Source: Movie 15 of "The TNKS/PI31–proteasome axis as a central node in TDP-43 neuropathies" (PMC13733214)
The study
The authors culture neurons from wild-type mice and from Prp-TDP-43 A315T transgenic mice, which express a human TDP-43 mutant linked to familial ALS. They film 20S proteasomes in axons and test what mutant TDP-43 and the enzyme tankyrase (TNKS) do to them.

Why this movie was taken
It is one of four movies of transgenic neurons treated with the TNKS inhibitor XAV939 (2 µM, 15 h); other sets show DMSO-treated and wild-type neurons. The cells are live primary spinal cord cultures from E12.5 embryos, imaged at day 6 in vitro. Red is MV151, a fluorescent probe that binds the catalytic subunits of active 20S proteasomes. Single panel, spinning-disc confocal. The short thin coloured line is probably a particle-tracking overlay. Scale bar 10 µm. The printed clock runs from 0:00 to 3:00, probably min:s. The methods state 0.5 s per frame, but many frames in the file are repeats.

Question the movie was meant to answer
Do labelled proteasome spots move along the axons of these treated neurons, and if so how far, how fast and in which direction?

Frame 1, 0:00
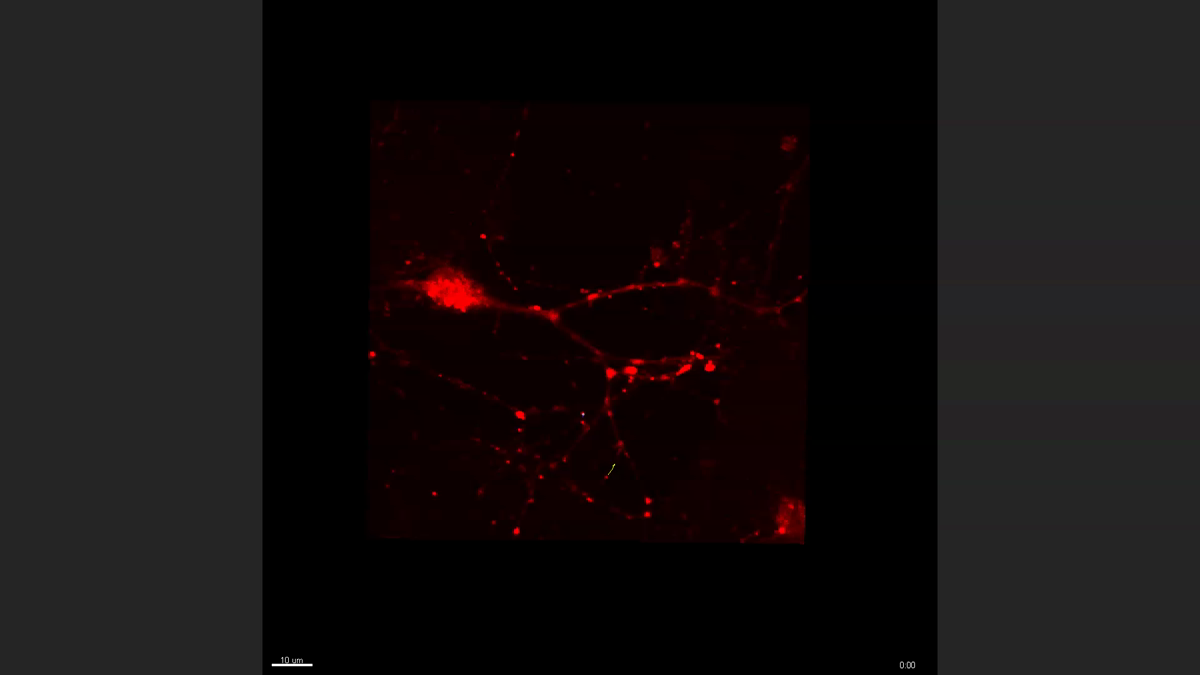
These are living spinal cord neurons carrying ALS-linked mutant TDP-43, and MV151 marks 20S proteasomes that were active when it bound their catalytic subunits; the bond is covalent, so labelled sites are then blocked and the signal reports where these particles go, not their continuing activity (PMC6438883). Proteasomes degrade proteins locally, so a neuron must supply them to processes far from the soma. In other neurons they spread by diffusion and by motor-driven transport along microtubules, with kinesin generally carrying cargo outward along axons and dynein carrying it back. PI31 has been described as an adaptor for dynein-mediated proteasome transport in axons (PMC12148024), and tankyrase can ADP-ribosylate PI31, so tankyrase inhibition by XAV939 could plausibly alter this traffic or 26S assembly.

At the start, labelled proteasomes are present from soma to fine neurites. One soma is densely labelled and sends out a thick process that forks, with weaker, continuous signal along its branches. Beyond the fork, label gathers into large clusters on the lower branch and beads the thin neurites with small puncta. The clusters may be proteasome-rich varicosities, stalled cargo or probe trapped in other compartments; small puncta are better candidates for transport. One sits near the end of the probable track, a path of only about 3 µm. A single frame cannot show movement, and without an axon marker or a traced soma, that punctum's anterograde or retrograde direction remains unknown.

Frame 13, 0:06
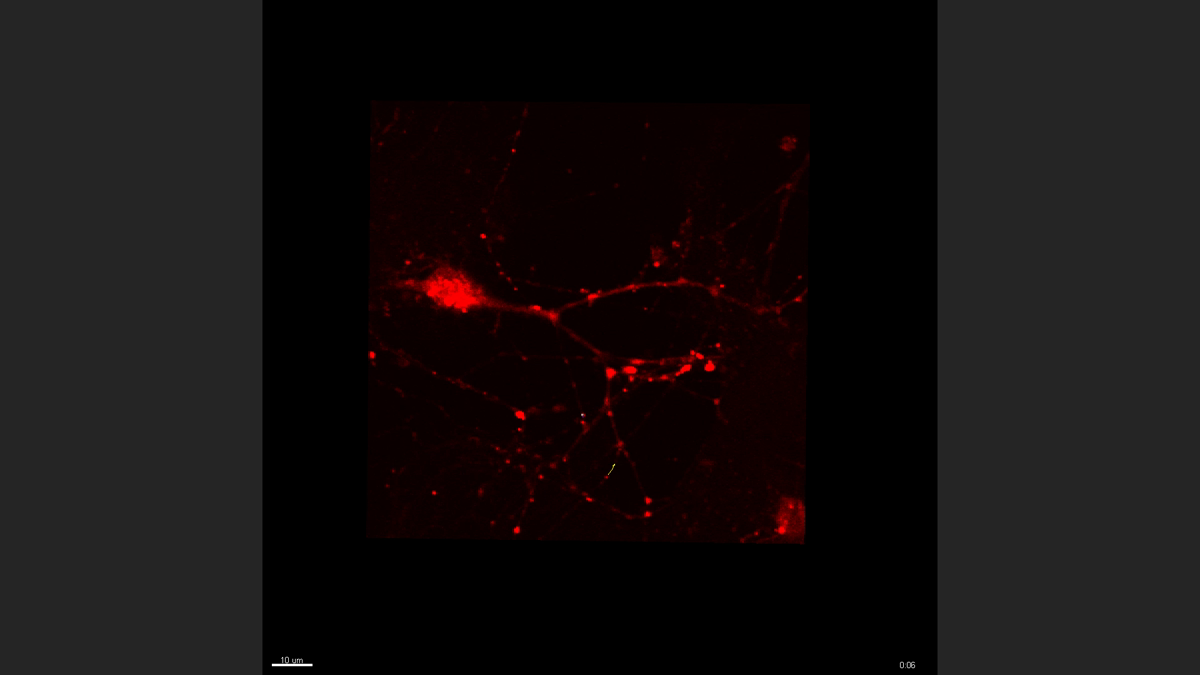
Most labelled proteasomes stay put over these 6 s, but several small MV151 puncta are already moving. Near the far end of the upper branch, a punctum travels about 3 µm toward the swelling there, half of it in the first 2 s, then slows beside the swelling. It approaches along a line that lies off the branch, so it probably rides in a crossing neurite that joins it. Closer to the fork, another punctum on the branch's edge moves about 2 µm toward the labelled soma in 2 s and is lost at the bright swelling ahead, too quickly to exclude defocus.

In the long beaded neurite below the soma, a punctum moves about 1.5 µm away from the large bead at that neurite's end. In the thin neurite above the soma, a punctum shifts about 1 µm away from the bright bead at its bend, mostly in the first 3 s, which diffusion could also produce.

Speeds of about 0.3–1 µm/s suggest motors for the longer moves, but direction cannot be converted to polarity without traced parent somas.

The large clusters and the punctum by the track do not move, so the clusters look anchored or trapped. Extra faint neurites probably reflect reduced compression, not growth or proteasome arrival.

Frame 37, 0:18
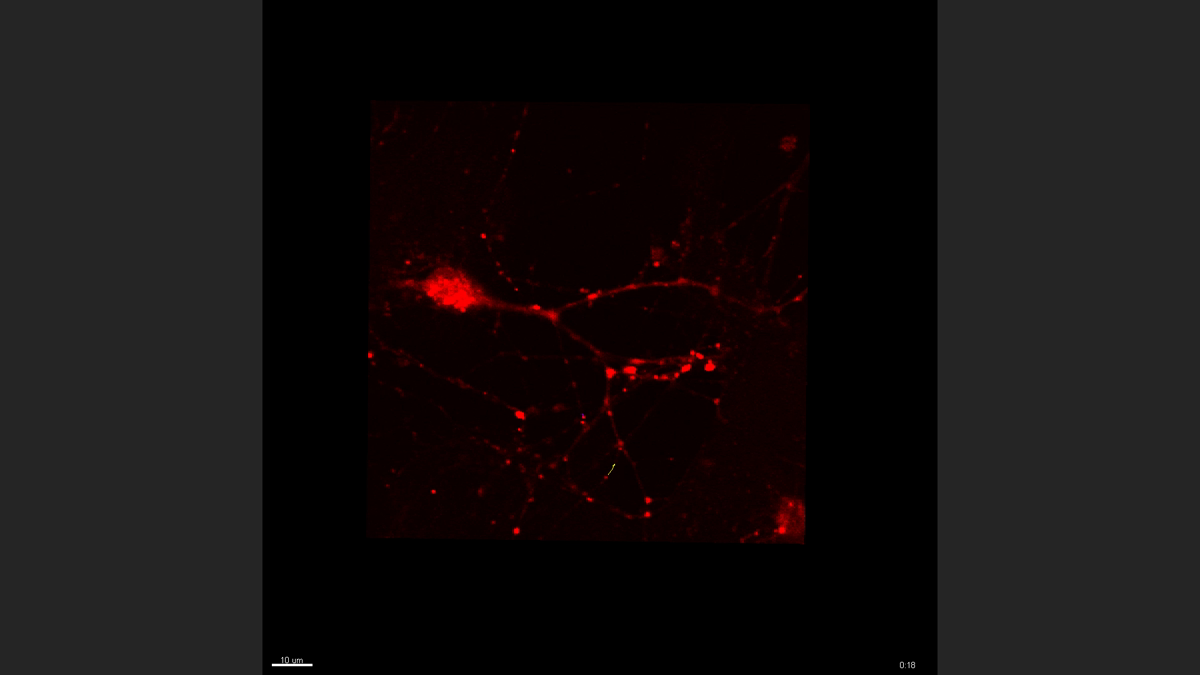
A few proteasome puncta keep travelling over these 12 s while the large clusters stay in place. In the long beaded neurite below the soma, a small MV151 punctum moves about 4 µm away from the large end bead, at roughly 0.3 µm/s and without reversing, then slows. Along the edge of the upper branch, a faint punctum advances roughly 6 µm toward the labelled soma before fading, at about 0.5 µm/s. Steady one-way progress over several micrometres favours motor transport over diffusion in both. At the far side of the field, another punctum runs along a thin neurite toward a neurite junction at about 1.9 µm/s, within the range of fast axonal transport known from other work (50–400 mm/day; PMC7531239), so it may be carried on a fast membrane cargo.

The punctum beside the upper-branch swelling holds until about 0:10, edges closer and dims, and is not separate by 0:16. It may have merged, passed behind the swelling or left focus.

The punctum in the thin neurite above the soma moves back and forth by about 1 µm with no net run, as expected of a tethered or freely jiggling particle. The punctum at the probable track's end has not moved along that path.

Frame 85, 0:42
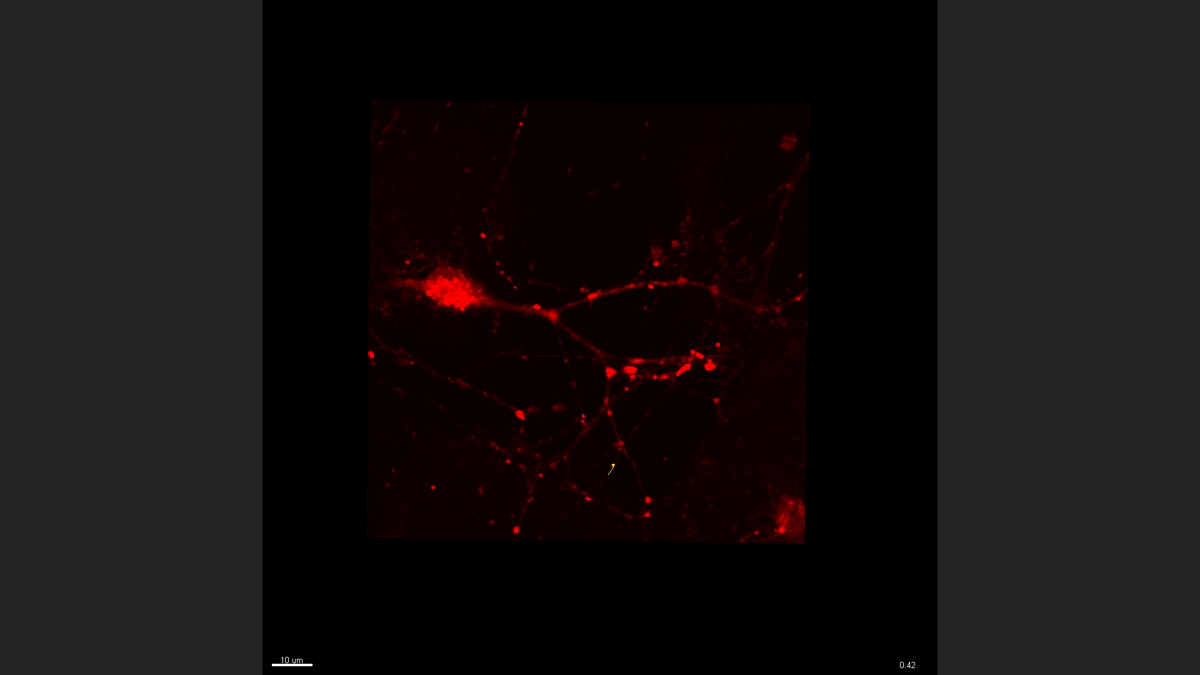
At least three MV151-labelled proteasome puncta make clear directed runs, while the large clusters stay anchored. On the upper branch, a bright punctum emerges at 0:22 on the soma side of the far swelling, probably the one that reached that swelling and faded. It runs about 9 µm toward the labelled soma by 0:33 at roughly 0.85 µm/s, pauses for 6–7 s, then resumes. It follows the branch's edge rather than its middle, so it may ride in a neurite bundled alongside; movement toward this soma is retrograde only if the punctum is inside this cell's axon.

The tracked punctum barely shifts until about 0:24. It then covers about 3 µm by 0:29, at roughly 0.6 µm/s, and stops there through 0:42. Pause, brief run and renewed pause suggest a motor engaging a microtubule and then releasing, stalling or becoming tethered.

In the thin neurite above the labelled soma, the jiggling punctum switches to steady travel away from the bead at the bend after 0:27, gaining about 6–7 µm. The change from local jitter to one-way movement marks a motor engaging. At the far side, the fast punctum reaches the neurite junction and fades by about 0:30.

Proteasomes can therefore move in these XAV939-treated mutant neurons, but a drug effect needs the DMSO comparison.

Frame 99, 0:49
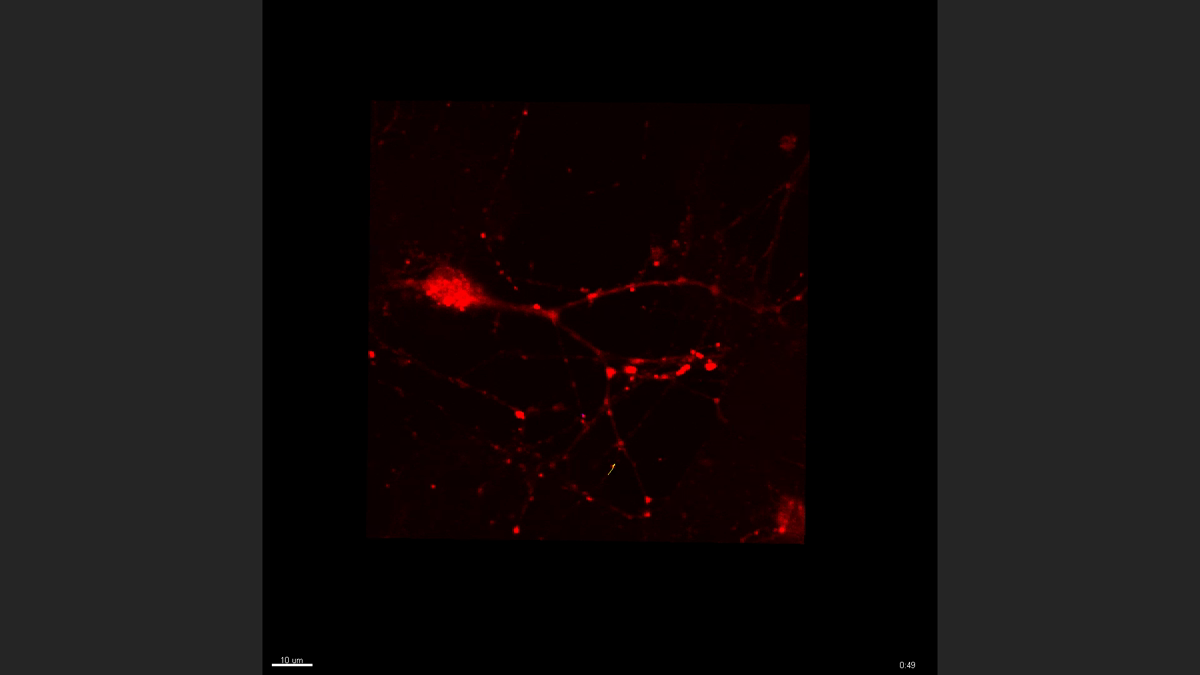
The MV151-labelled proteasome punctum on the upper branch continues after its pause, travelling about 4 µm toward the labelled soma in 7 s, averaging roughly 0.6 µm/s. It advances without reversing, fastest before 0:45, which argues against diffusion and for motor transport. If it is inside this branch, the movement is retrograde and probably dynein-driven should the branch be an axon; in a dendrite, mixed microtubules would leave the motor open. Its course along the branch's edge keeps a bundled neurite of another cell possible, and then the polarity would be unknown.

The punctum in the thin neurite above the soma also continues away from the fixed bead, adding about 2–3 µm. In the long beaded neurite below the soma, another punctum keeps creeping toward the field edge by less than 1 µm, so fast and slow carriers coexist. The tracked punctum shows no clear further run; it looks fainter, probably because the overlay covers it. The large clusters remain anchored, so only a small visible fraction of the label is moving.

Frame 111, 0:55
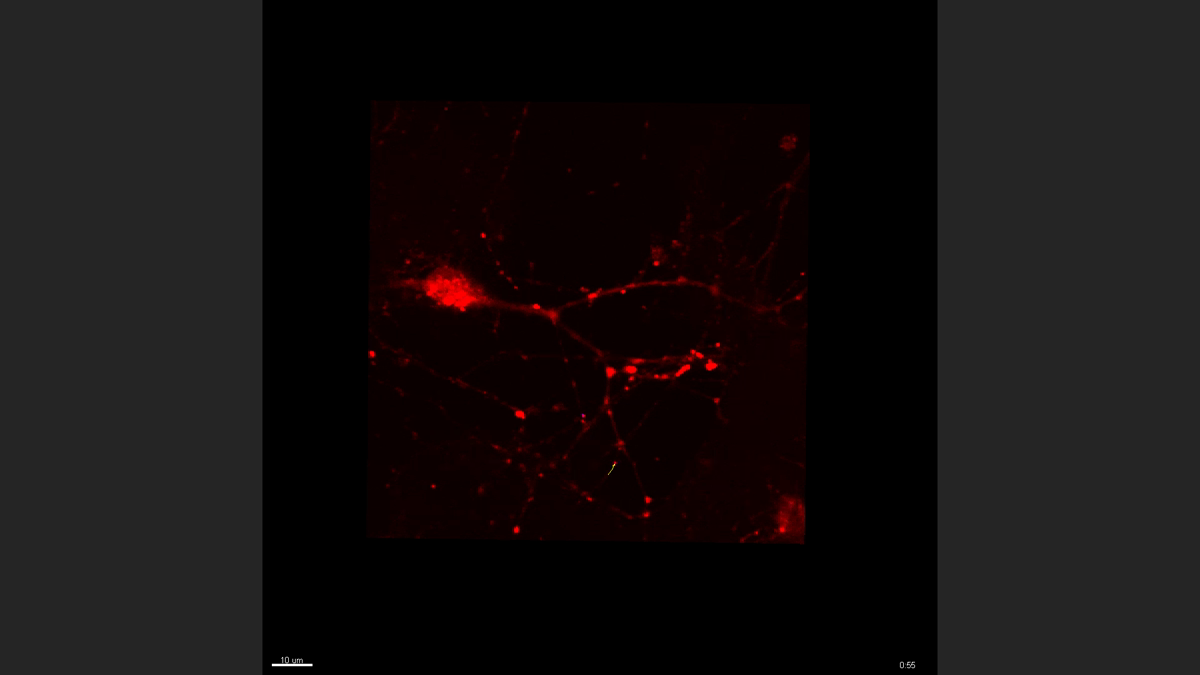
The upper-branch punctum keeps heading toward the labelled soma, but less evenly. This proteasome punctum gains about 2 µm in 6 s: only about 1 µm by 0:53, then roughly as much again in the last 2 s. It never reverses, so slow-then-faster progress still favours a motor that hesitates and resumes over diffusion. Crowding or opposing motors could cause the hesitation, though neither is visible.

The punctum in the thin neurite above the soma reaches the edge of the imaged field by 0:53. It has covered about 12 µm since it left its resting place, averaging roughly 0.5 µm/s, and its full run is cut short here; its polarity remains unknown.

The tracked punctum makes a second, smaller move: at about 0:54 it hops roughly 1 µm farther in the same direction within a second, ending just beyond the drawn track. Its 25 s stop was therefore a pause and not permanent detachment, and its motor or tether can still let it advance. The large clusters remain anchored.

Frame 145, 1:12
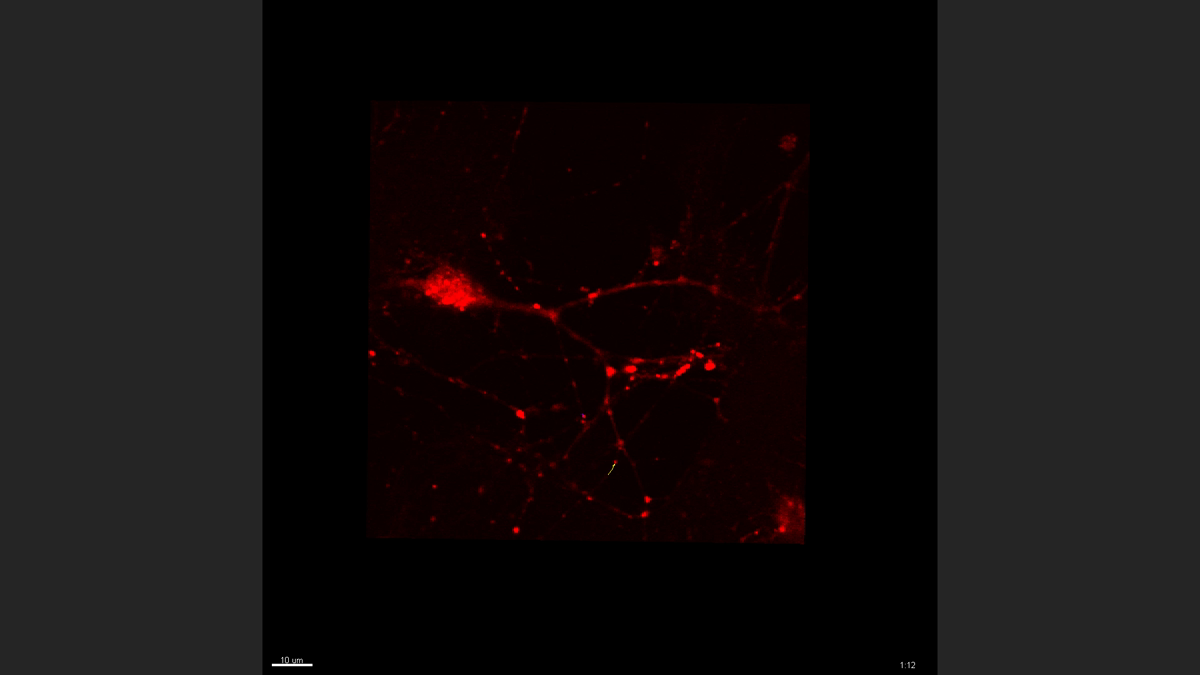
The proteasome punctum on the upper branch completes its approach to the bright swelling nearer the fork, which strengthens the case for intermittent motor transport. It gains about 3 µm by 1:01, hesitates for only a second or so, then advances about 2.5 µm more by 1:08, slowing and dimming as it nears the swelling. It is last seen about 2 µm from the swelling's centre and is gone by 1:10. Docking or merging there is therefore plausible, but the swelling does not brighten, so delivery is not shown; loss of focus would look the same. From where it emerged at 0:22, it has travelled about 23 µm in 46 s, near 0.5 µm/s including pauses. Polarity still depends on whether it lies in this branch.

A new punctum enters the tangle of thin neurites below the labelled neuron from the edge of the field at about 0:57 and moves inward about 6 µm by 1:12, near 0.4 µm/s. In the long beaded neurite below the soma, another creeps about 3 µm toward the field edge.

The tracked punctum has stayed at its new position since 0:55. The large clusters also hold position, suggesting that stable anchoring or trapping still dominates over transport.

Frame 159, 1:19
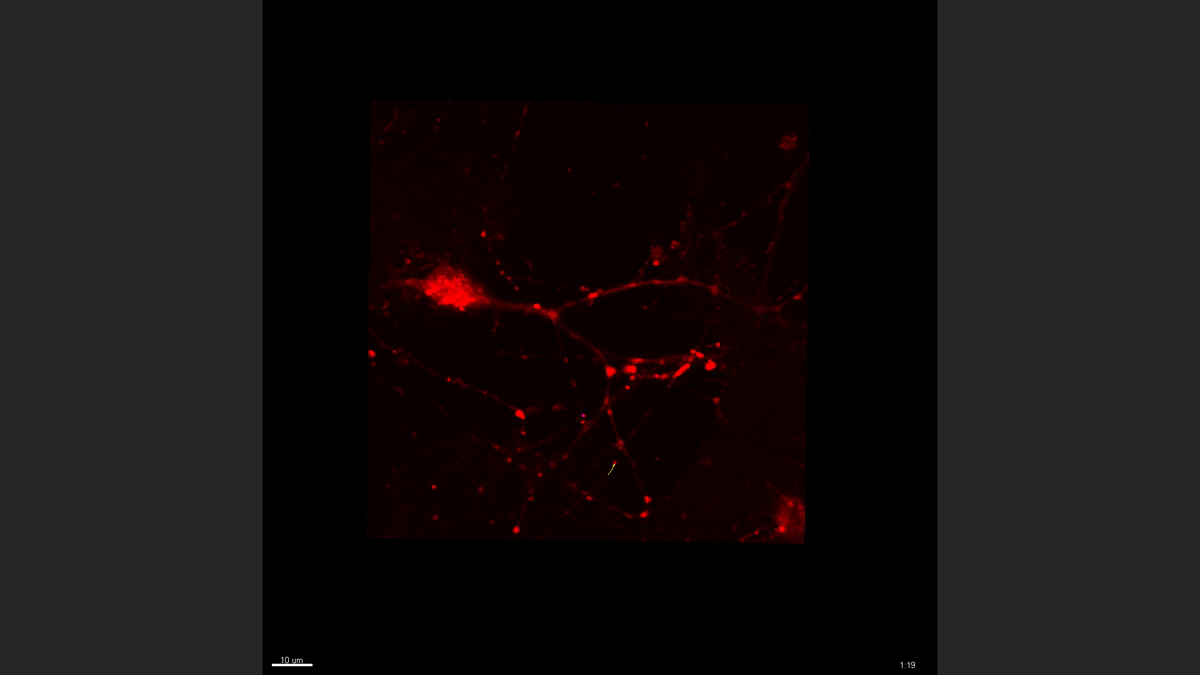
The labelled proteasomes are comparatively quiet over these 7 s, with only short, slow advances. In the long beaded neurite below the soma, the MV151 punctum moves on by about 0.5 µm toward the field edge. The newcomer in the lower tangle gains a similar distance, and in a faint neurite near the field edge above the soma a punctum starts inward by 1–2 µm. Shifts this small could be slow transport or local diffusion if taken alone, though the first two continue in their earlier direction.

The tracked punctum stays at its stopping point, now about 24 s since its last hop. A motor that remains bound but stalled and a tether to cytoskeleton or membrane would look the same.

The punctum that ran along the upper branch does not reappear, and the swelling ahead of it neither moves nor brightens. Merger therefore remains possible but unsupported. The large clusters on the lower branch also hold position, again consistent with anchoring or trapping. Transport in these XAV939-treated mutant neurons thus includes slower stretches between runs, which cannot be attributed to the drug or to mutant TDP-43.

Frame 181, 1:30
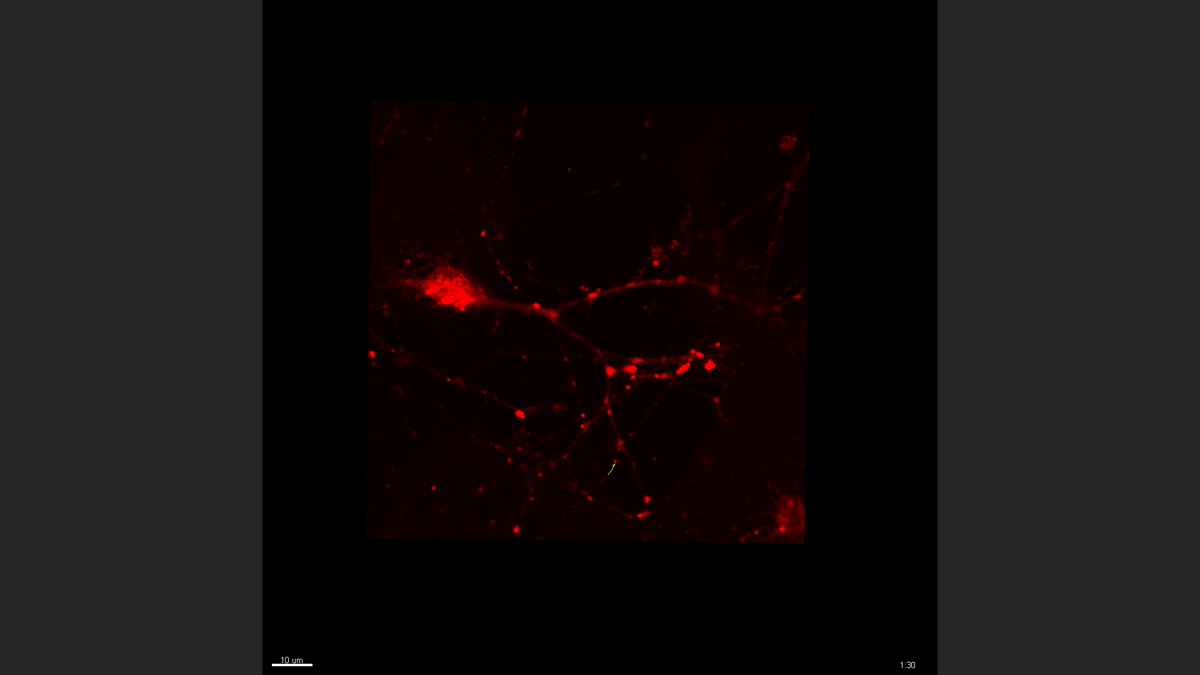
Directed movement continues in thin neurites away from the labelled neuron's own branches. In a faint neurite near the field edge above the soma, an MV151 punctum moves inward about 6 µm in roughly 12 s, near 0.5 µm/s, a one-way advance that suggests a motor. In the tangle below the labelled neuron, the punctum that came in from the field edge gains about 2–3 µm and then slows to a stop. The punctum in the lowest looped neurite has separated by nearly 2 µm from its neighbouring bead since about 0:55, roughly half of it in this interval, which could be slow transport or sliding of the local membrane. None of these neurites has a traced soma, so polarity is unknown.

The tracked punctum remains at its stopping point, about 35 s after its last hop. The upper-branch swelling neither moves nor clearly brightens, and no separate punctum emerges on either side of it. If the earlier runner did merge there, it has not visibly left again. The large clusters on the lower branch keep their positions and spacing, still consistent with anchoring or trapping.

